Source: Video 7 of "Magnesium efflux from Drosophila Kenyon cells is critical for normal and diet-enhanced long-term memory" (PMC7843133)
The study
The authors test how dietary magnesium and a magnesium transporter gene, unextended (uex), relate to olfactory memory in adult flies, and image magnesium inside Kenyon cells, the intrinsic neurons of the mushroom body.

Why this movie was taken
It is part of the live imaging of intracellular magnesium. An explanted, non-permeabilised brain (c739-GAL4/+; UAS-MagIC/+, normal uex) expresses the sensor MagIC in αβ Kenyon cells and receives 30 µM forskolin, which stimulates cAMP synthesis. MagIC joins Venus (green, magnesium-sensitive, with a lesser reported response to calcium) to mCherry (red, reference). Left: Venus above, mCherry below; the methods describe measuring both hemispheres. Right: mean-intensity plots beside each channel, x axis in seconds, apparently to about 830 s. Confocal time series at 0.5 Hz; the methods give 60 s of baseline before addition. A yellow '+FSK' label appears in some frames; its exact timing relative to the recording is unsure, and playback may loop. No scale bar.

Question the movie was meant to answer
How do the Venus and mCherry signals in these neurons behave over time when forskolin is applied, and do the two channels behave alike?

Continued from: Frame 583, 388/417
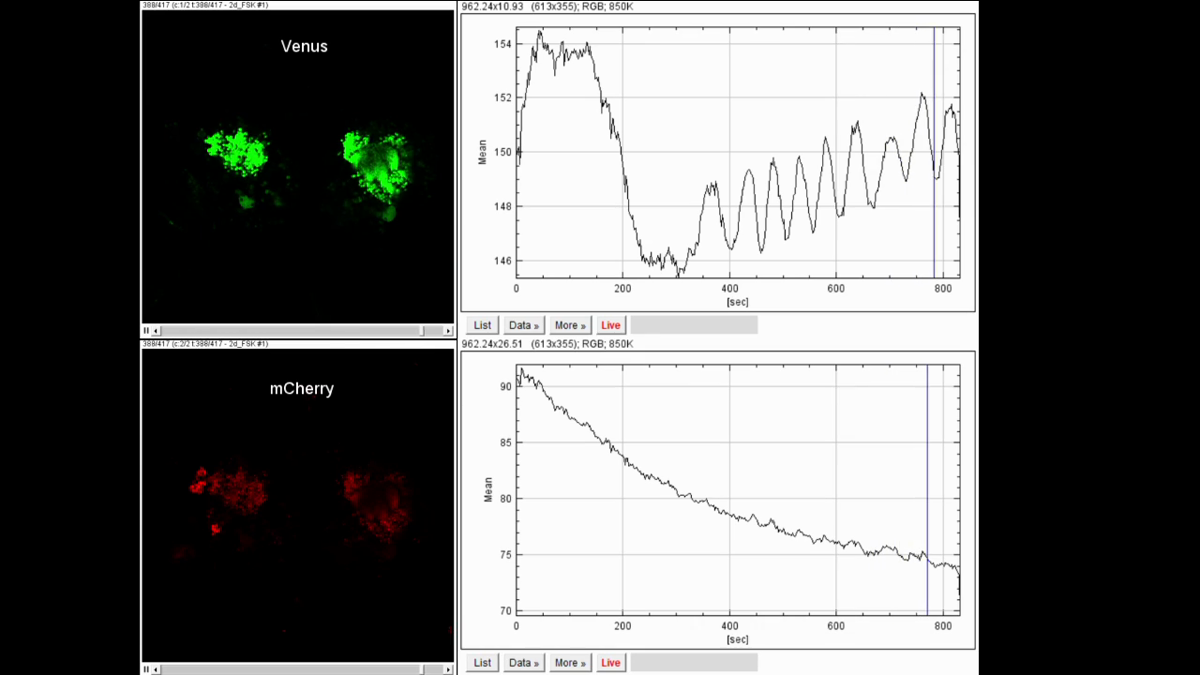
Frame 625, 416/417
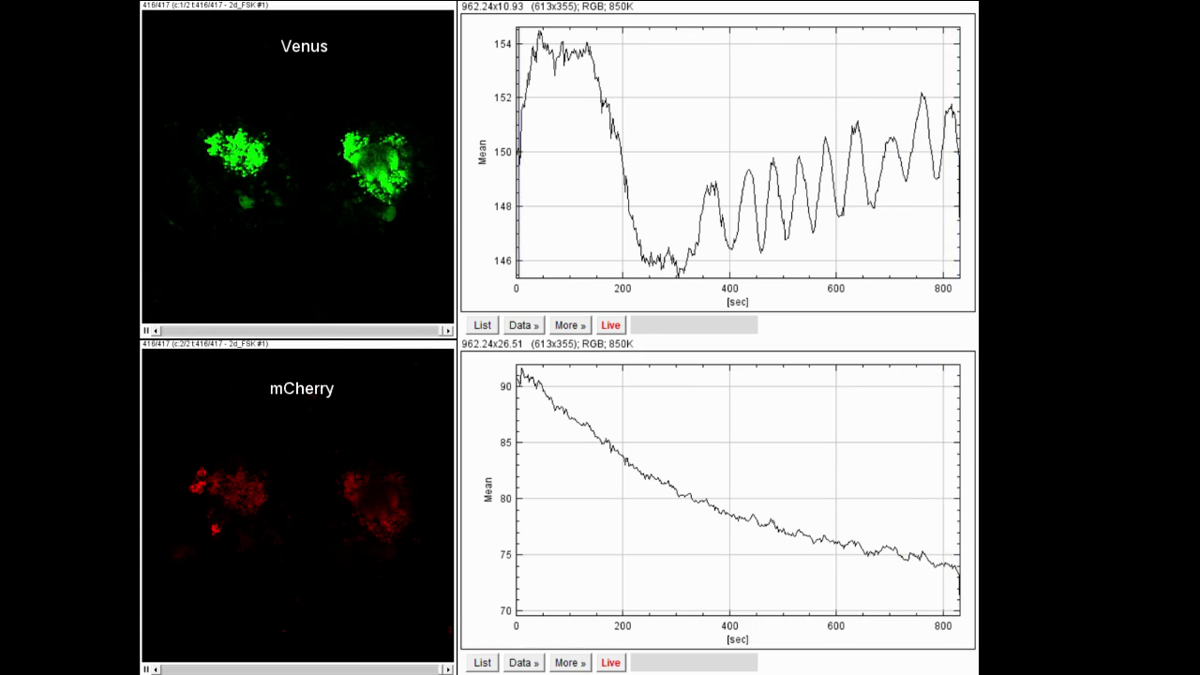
The αβ Kenyon cells complete one more wave before the recording ends near 830 s, so the rhythm is still running after nine peaks. Mean Venus rises from about 149.0 near 790 s to 151.7 near 815 s, just over 50 s after the last crest, then falls. Unsaturated cells in both clusters take part, gaining about 2% on the calyx side and 1.5% on the other. mCherry gains under 0.5% on that upstroke, so the ratio clearly rises. This again favours magnesium entry or release from buffers over a purely shared optical change, with calcium still possible.

In the very last samples both traces plunge, mCherry by roughly 3%, more than Venus. So abrupt a shared loss is probably movement or an end-of-recording artefact.

Overall the two halves of MagIC behave differently: mCherry loses nearly a fifth, mostly smoothly, while mean Venus swings around its starting level. That steady mean conceals the two hemispheres parting, Venus ending roughly a tenth brighter on the calyx side and nearly as much dimmer on the other. Delayed feedback downstream of cAMP could produce such waves, but without an untreated brain or a *uex* mutant here, neither forskolin's role nor UEX's is established.

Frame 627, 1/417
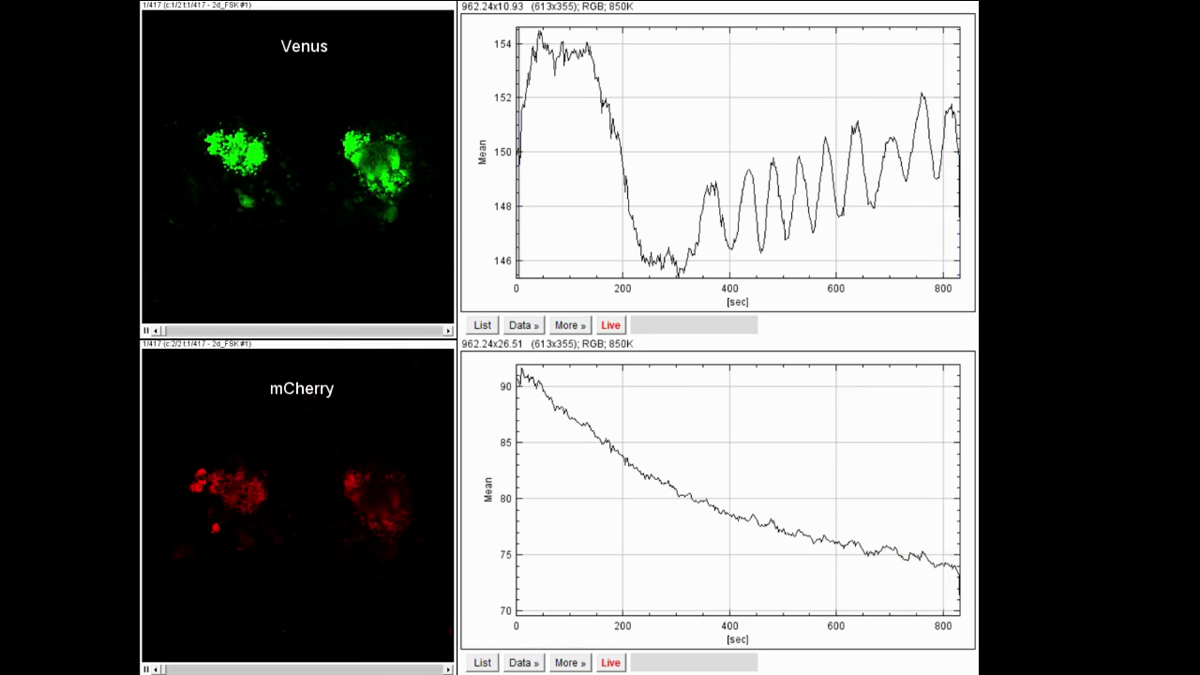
The αβ Kenyon cells did not jump back to an earlier state: the recording has looped from its last moments to the first frame. Comparing the two ends, about 14 minutes apart, mCherry is brighter at the start in both clusters, which fits bleaching. Venus is similar only on average: the calyx-side cluster is dimmer at the start than at the end, and the opposite cluster brighter. Magnesium could differ between hemispheres, but slow local change of focus is simpler.

The wider gap also shows that cell bodies stay unchanged only over short intervals. By the end, the cluster with the calyx-like zone had gained more distinct bodies along its upper outer and lower edges, and the structure just below it was rounder and brighter in Venus. The clusters had also crept sideways by less than a fifth of a cell body, too smoothly to produce the waves. Slow focal drift or tissue deformation is likely, although some cells may have gained signal. The long-term ratio trend is therefore weaker evidence for magnesium gain than the repeated waves.

'+FSK' is absent from this replayed first frame. The label is evidently a caption tied to playback, so its absence now says nothing about when forskolin was added.

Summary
Αβ Kenyon cells keep free magnesium within limits through entry, extrusion and buffering. In other work, cAMP made by Rutabaga cyclase in these neurons supports memory (PMC4523784); forskolin bypasses dopamine by stimulating cyclase directly. Here mean Venus, the magnesium-sensitive half of MagIC, rose about 3% to a peak near 45 s, mainly in the cluster with the calyx-like zone, and held a plateau to about 140 s. It then fell about 5%, in both clusters, to a floor at 240–300 s. From about 305 s it oscillated, with nine peaks between 370 and 815 s, 45–65 s apart, each swinging roughly 2%. Both clusters followed the waves in phase, calyx-side cells by about 3% and the others by 1–2%. The rising baseline came from the calyx side alone; the other cluster slowly dimmed. mCherry declined from about 91 to 74, mostly as bleaching would produce. The waves probably reflect delayed feedback in ion handling, perhaps tuned by cAMP and involving UEX. The link to cAMP is likely indirect, since the cyclic-nucleotide-like domain of mammalian CNNM4 does not bind cAMP (PMC6940986). Calcium and a shared optical component may contribute.

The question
This movie answers partly. The channels do not behave alike: Venus rises, falls and then oscillates, while mCherry mainly fades. The difference is clearest at clock 146 to 298, where Venus makes large waves with little mCherry change, and again near 379 and 416. They are not independent either. mCherry faded about twice as fast during the Venus fall, and its ripples matched the later waves at a quarter to half their relative size, most around 339–347. The waves are too small to see by eye but measurable in the imaged cells of both clusters. They do not follow sideways movement, leaving ionic change, an axial focus change or a change in the Venus channel as candidates. Forskolin's role is not established. The '+FSK' label shows for about the first 25 s, so addition was probably at or before the start, but no baseline, untreated or *uex* mutant brain is shown here. Companion brains of the same genotype given MgCl2 or EDTA show large, slow Venus changes and no evident rhythm like this, but they are not forskolin controls.

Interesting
1. Cells oscillate together across hemispheres. Most measurable cell-sized spots on the calyx side follow the mean wave, and both clusters keep time, except near 700 s when the opposite cluster barely rose. That lapse argues against a simple uniform flicker of illumination. Network activity, calcium or local focus could still produce synchrony; in other work, forskolin alone evoked synchronous calcium responses in the mushroom bodies of two of eight flies (PMC4596083). High confidence in the rhythm, moderate in synchrony, because the brightest cells are saturated, low in an ionic cause. Test: unsaturated single-cell traces with tetrodotoxin, a calcium sensor and a magnesium-insensitive Venus–mCherry control.

2. Venus passes through a plateau and fall before the waves. The ratio hardly changed over the fall, and mCherry's fading also quickened, so part of it is shared. The rest could be an early cAMP phase, a pH or calcium effect, or settling of the explant; a companion brain rose in both channels before any addition. Low confidence. Test: time-stamped forskolin or vehicle after a longer baseline, with pH, cAMP and calcium sensors.

3. A few bodies beside one cluster are bright in mCherry but poor in Venus throughout. They may be damaged cells, or cells with mCherry persisting in acidic lysosomes; low magnesium is less likely. The mismatch is clear, its cause is not. Test: lysosomal and viability dyes, and magnesium clamping after permeabilisation.

